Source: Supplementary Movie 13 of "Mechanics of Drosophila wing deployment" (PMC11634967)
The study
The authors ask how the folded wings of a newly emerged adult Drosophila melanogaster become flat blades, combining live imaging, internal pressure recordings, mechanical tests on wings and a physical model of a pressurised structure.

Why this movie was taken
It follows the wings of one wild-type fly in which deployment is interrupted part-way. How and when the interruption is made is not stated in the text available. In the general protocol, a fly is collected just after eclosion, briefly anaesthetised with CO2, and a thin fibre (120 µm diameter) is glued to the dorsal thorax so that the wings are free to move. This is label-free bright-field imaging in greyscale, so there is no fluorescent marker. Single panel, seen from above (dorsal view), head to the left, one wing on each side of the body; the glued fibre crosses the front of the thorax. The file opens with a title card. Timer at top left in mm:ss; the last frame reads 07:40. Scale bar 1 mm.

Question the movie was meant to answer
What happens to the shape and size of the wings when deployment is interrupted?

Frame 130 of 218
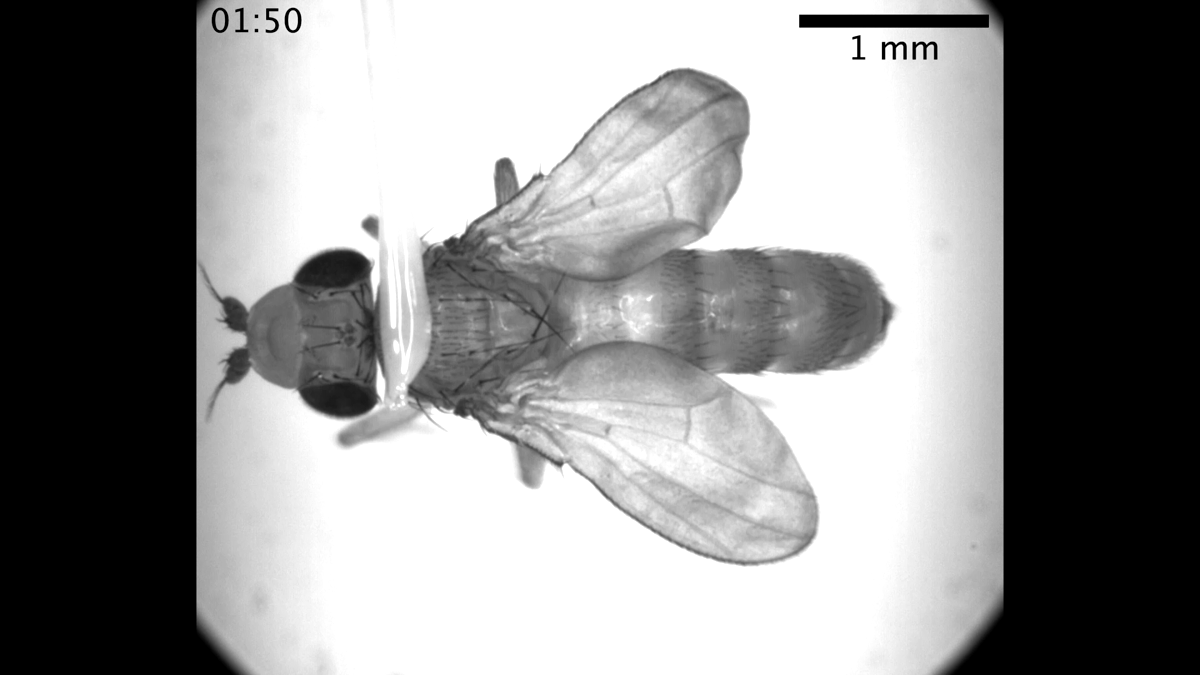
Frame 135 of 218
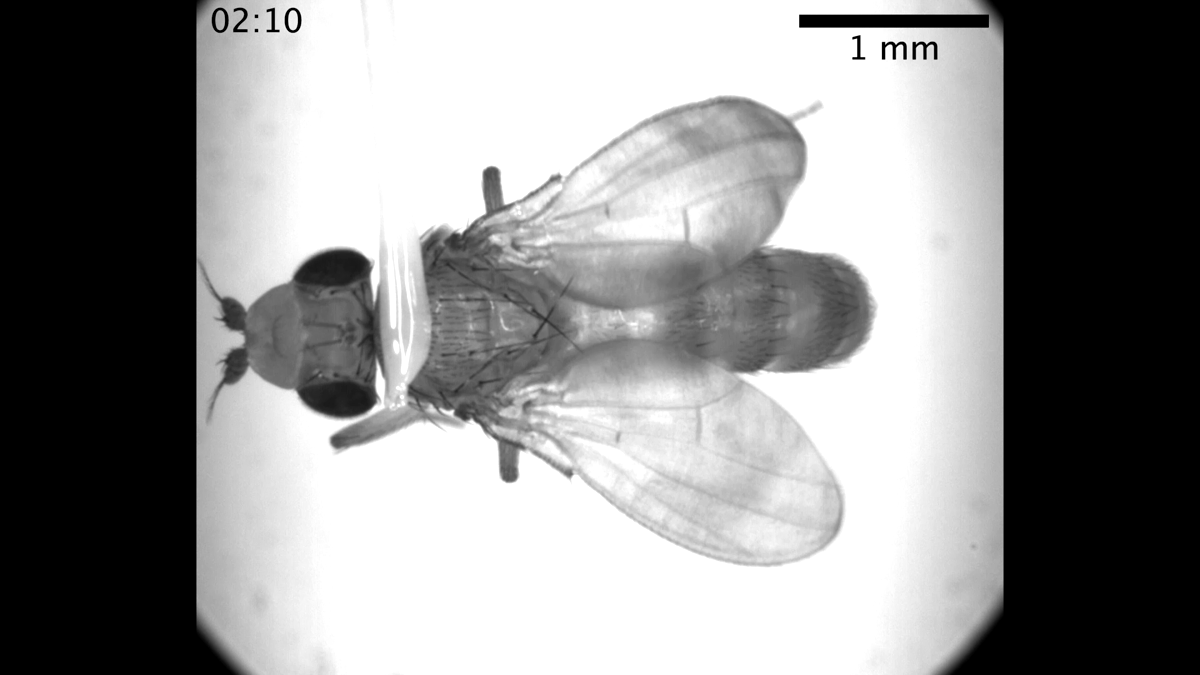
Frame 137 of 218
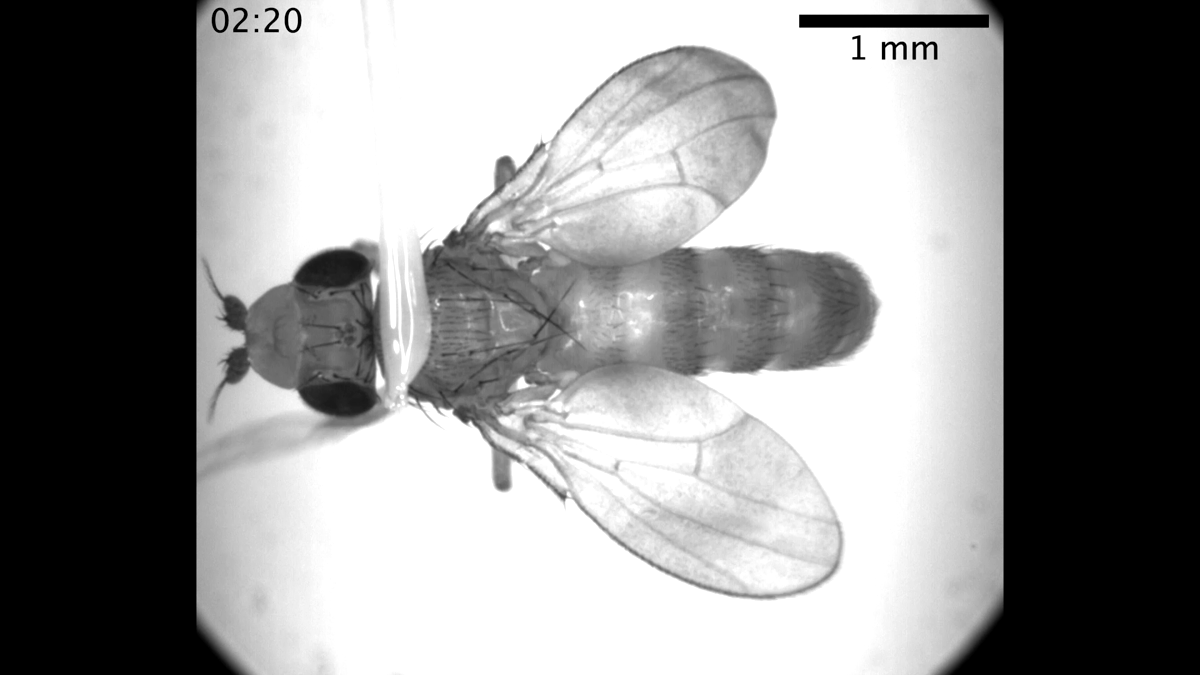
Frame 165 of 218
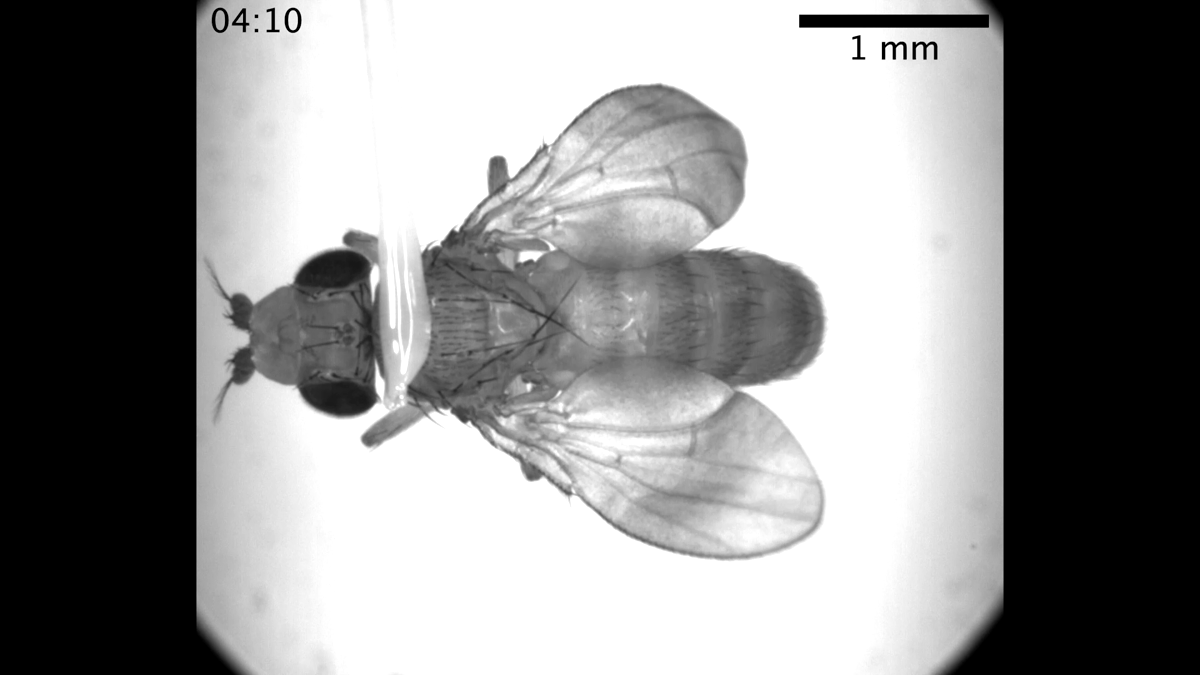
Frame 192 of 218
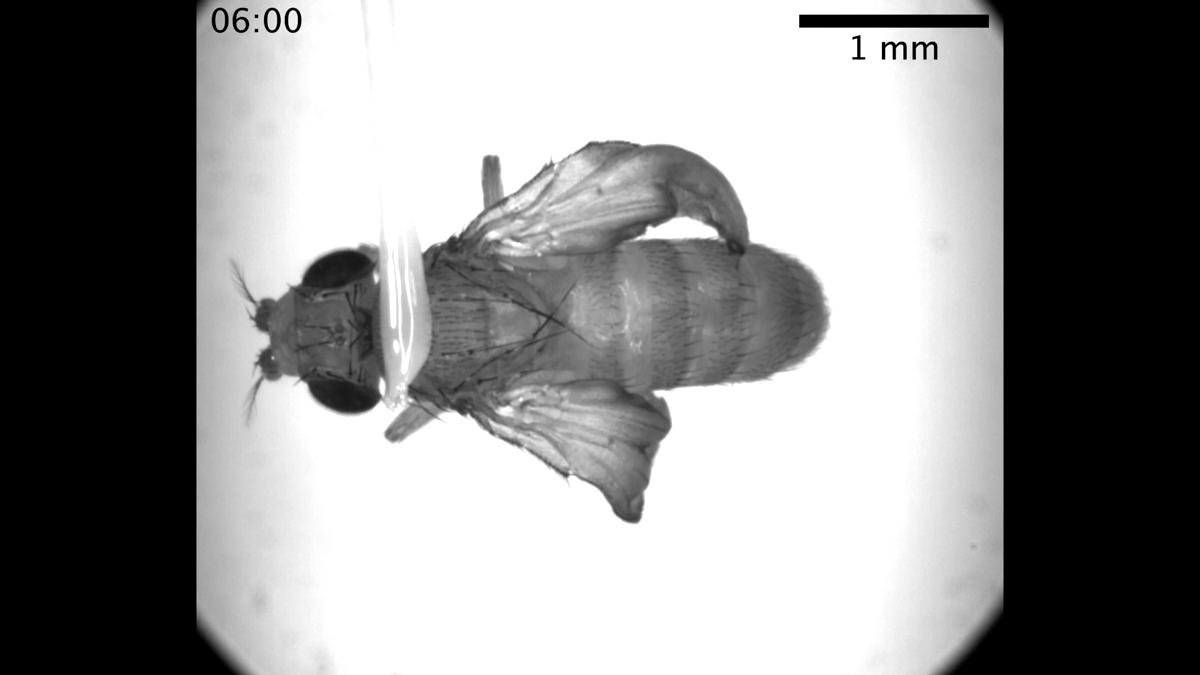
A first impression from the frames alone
Collapse creases may re-form where the wing opened last. Seen: at 01:00 the half-open left blade has a sharp notch in its posterior margin, part-way along the blade. The margin smooths during opening. At 04:50 a kink appears at a similar distance from the hinge, and by 05:10 to 05:40 a transverse fold runs across the blade from about there. The right wing never fully loses its posterior distal notch and collapses first. Inference: pupal fold lines may stay as soft hinges after the blade looks flat, so crumpling could be partly a return to old folds. Alternatively, the crease simply sits where a vein ends and stiffness drops.

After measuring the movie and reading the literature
Collapsing fly wing edge re-creases at old sites
In one fly whose half-finished wings deflated, the rear edge buckled again about where it had been creased during opening, but whether the big fold across the blade also reused an old line could not be settled.

Two limits come first. Only one fly was interrupted, so nothing here can be shown to repeat. And no test of cause could be run: the movie has no stiffness, cuticle or pressure measurement.

A newly emerged fly opens its packed wings with blood pressure. Here opening fails and both blades crumple within minutes. The question was whether they crumple along old folds.

The film holds 47 distinct images. The rear edge of each wing has a corner at the tip of vein L5 during opening. In 2 of 2 wings the corner during collapse is at that tip again. The first reader's match is real, but it falls at a vein end, where either an old fold or lost support would put it.

A crease between the L5 and L4 tips is more telling, because no vein ends there. On the left wing it lies at 0.61-0.65 of the interval in opening, fades while the blade is flattest, and returns at 0.54-0.65. Three of the seven return images have a partly interpolated edge, and chance could give such a match perhaps one time in five. On the right wing the notch never fully opens, and that wing crumples first by eye. So fading and return is seen in 1 of 2 wings; in the other the crease simply stayed.

The transverse fold is undecided. On L4 it lies nearer the posterior crossvein in collapse than the opening bend did, in 3 of 3 images. On L3 the darkest positions overlap: 0.97 and 1.42 crossvein spacings in opening against 1.16 to 1.32 in collapse, and my traced opening bend varied from 0.35 to 0.69 of the vein. A dark patch between L3 and L4, where the fold later grows, is visible even in the flattest blade. I had read this fold as new; the numbers do not carry that.

No other movie viewed shows a collapse. Movie 1 shows that creased edges are normal in opening.

The source already gives the main idea: wings fold back 'imperfectly, but with their longitudinal vein folds and marginal folds' (Supplementary Fig. 8a; peer review). The nearest outside paper opened describes Cysu wing collapse, without crease coordinates in the passages read.

Verdict: the crease observation is partly confirmed. Return of marginal folds is seen and is the authors' own statement; lasting soft hinges remain untested. What is left is a small one-fly detail of where the margin creases.

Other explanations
1. Stiffness drop at vein ends alone (about 25%). For: corner at the L5 tip in both phases in both wings, and the left transverse fold starts there. Against: does not explain the left off-vein crease. The right notch persisted rather than re-formed, so it does not test this.
2. Full return to packed folds, including the transverse one (about 15%). For: marginal match; L3 darkest positions overlap between opening and collapse; a dark patch between L3 and L4 is visible while the blade is flattest (135-165) and the fold grows in that region, so the fold may start at a mark already there. Against: L4 fold is more proximal by both measures in 3 of 3 collapse images.
3. Tilt, abdomen or leg contact (about 5%). For: images 167-172 overlap the abdomen, the distal panel tilts and leg contact is possible. Against: corner and crease are seen with the distal margin clear at 175-182; right crease persists in all poses viewed from 137 to 165.

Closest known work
PMC11634967 (source; opened by keyword with its supplements): same movie, and it already says marginal and longitudinal folds return. What is left: the corner at the L5 tip, an off-vein crease position on one wing, and the persistent right notch.
PMC5225594 (opened, passages): nearest outside paper. Cysu mutant wings fail to expand properly; Esg-GAL4>CysuIR wings expand and collapse about 3 h later. Same: collapse of a fly wing. Differs: genetic, and slower in the second case; no crease coordinates in the passages read.
PMC6784296 (abstract opening only, not opened): insect-inspired vein-driven crease patterns in models.
Six searches gave no map of refolding creases against packed folds.

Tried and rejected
My first version claimed the transverse fold forms in a new place. It used one hand-traced L3 bend (123) and left out the bend at 127 (0.35) and the L3 darkest points that overlap. That claim is withdrawn to 'undecided'.
Whole-wing area by threshold: mask breaks on bright blades. First margin tracing jumped to the abdomen. Left-wing concavity in a check discarded for 130, 137-155 and 165 (failed hull step). Right crease positions at the search limit 0.87 (127, 132, 167, 170, 175), 0.82 at 130 and 0.45 at 172 do not give a steady crease; so the right position holds for 137-165 (0.72-0.81) and its contrast weakens to -0.06, no stronger than the left 'faded' level. Right crease persistence therefore also rests on viewing. L4 minima at 0.9 in a check (177, 180) are the vein tip. The crease search covered 0.40-0.88, so a chance match within 0.05 on one wing is roughly one in five.

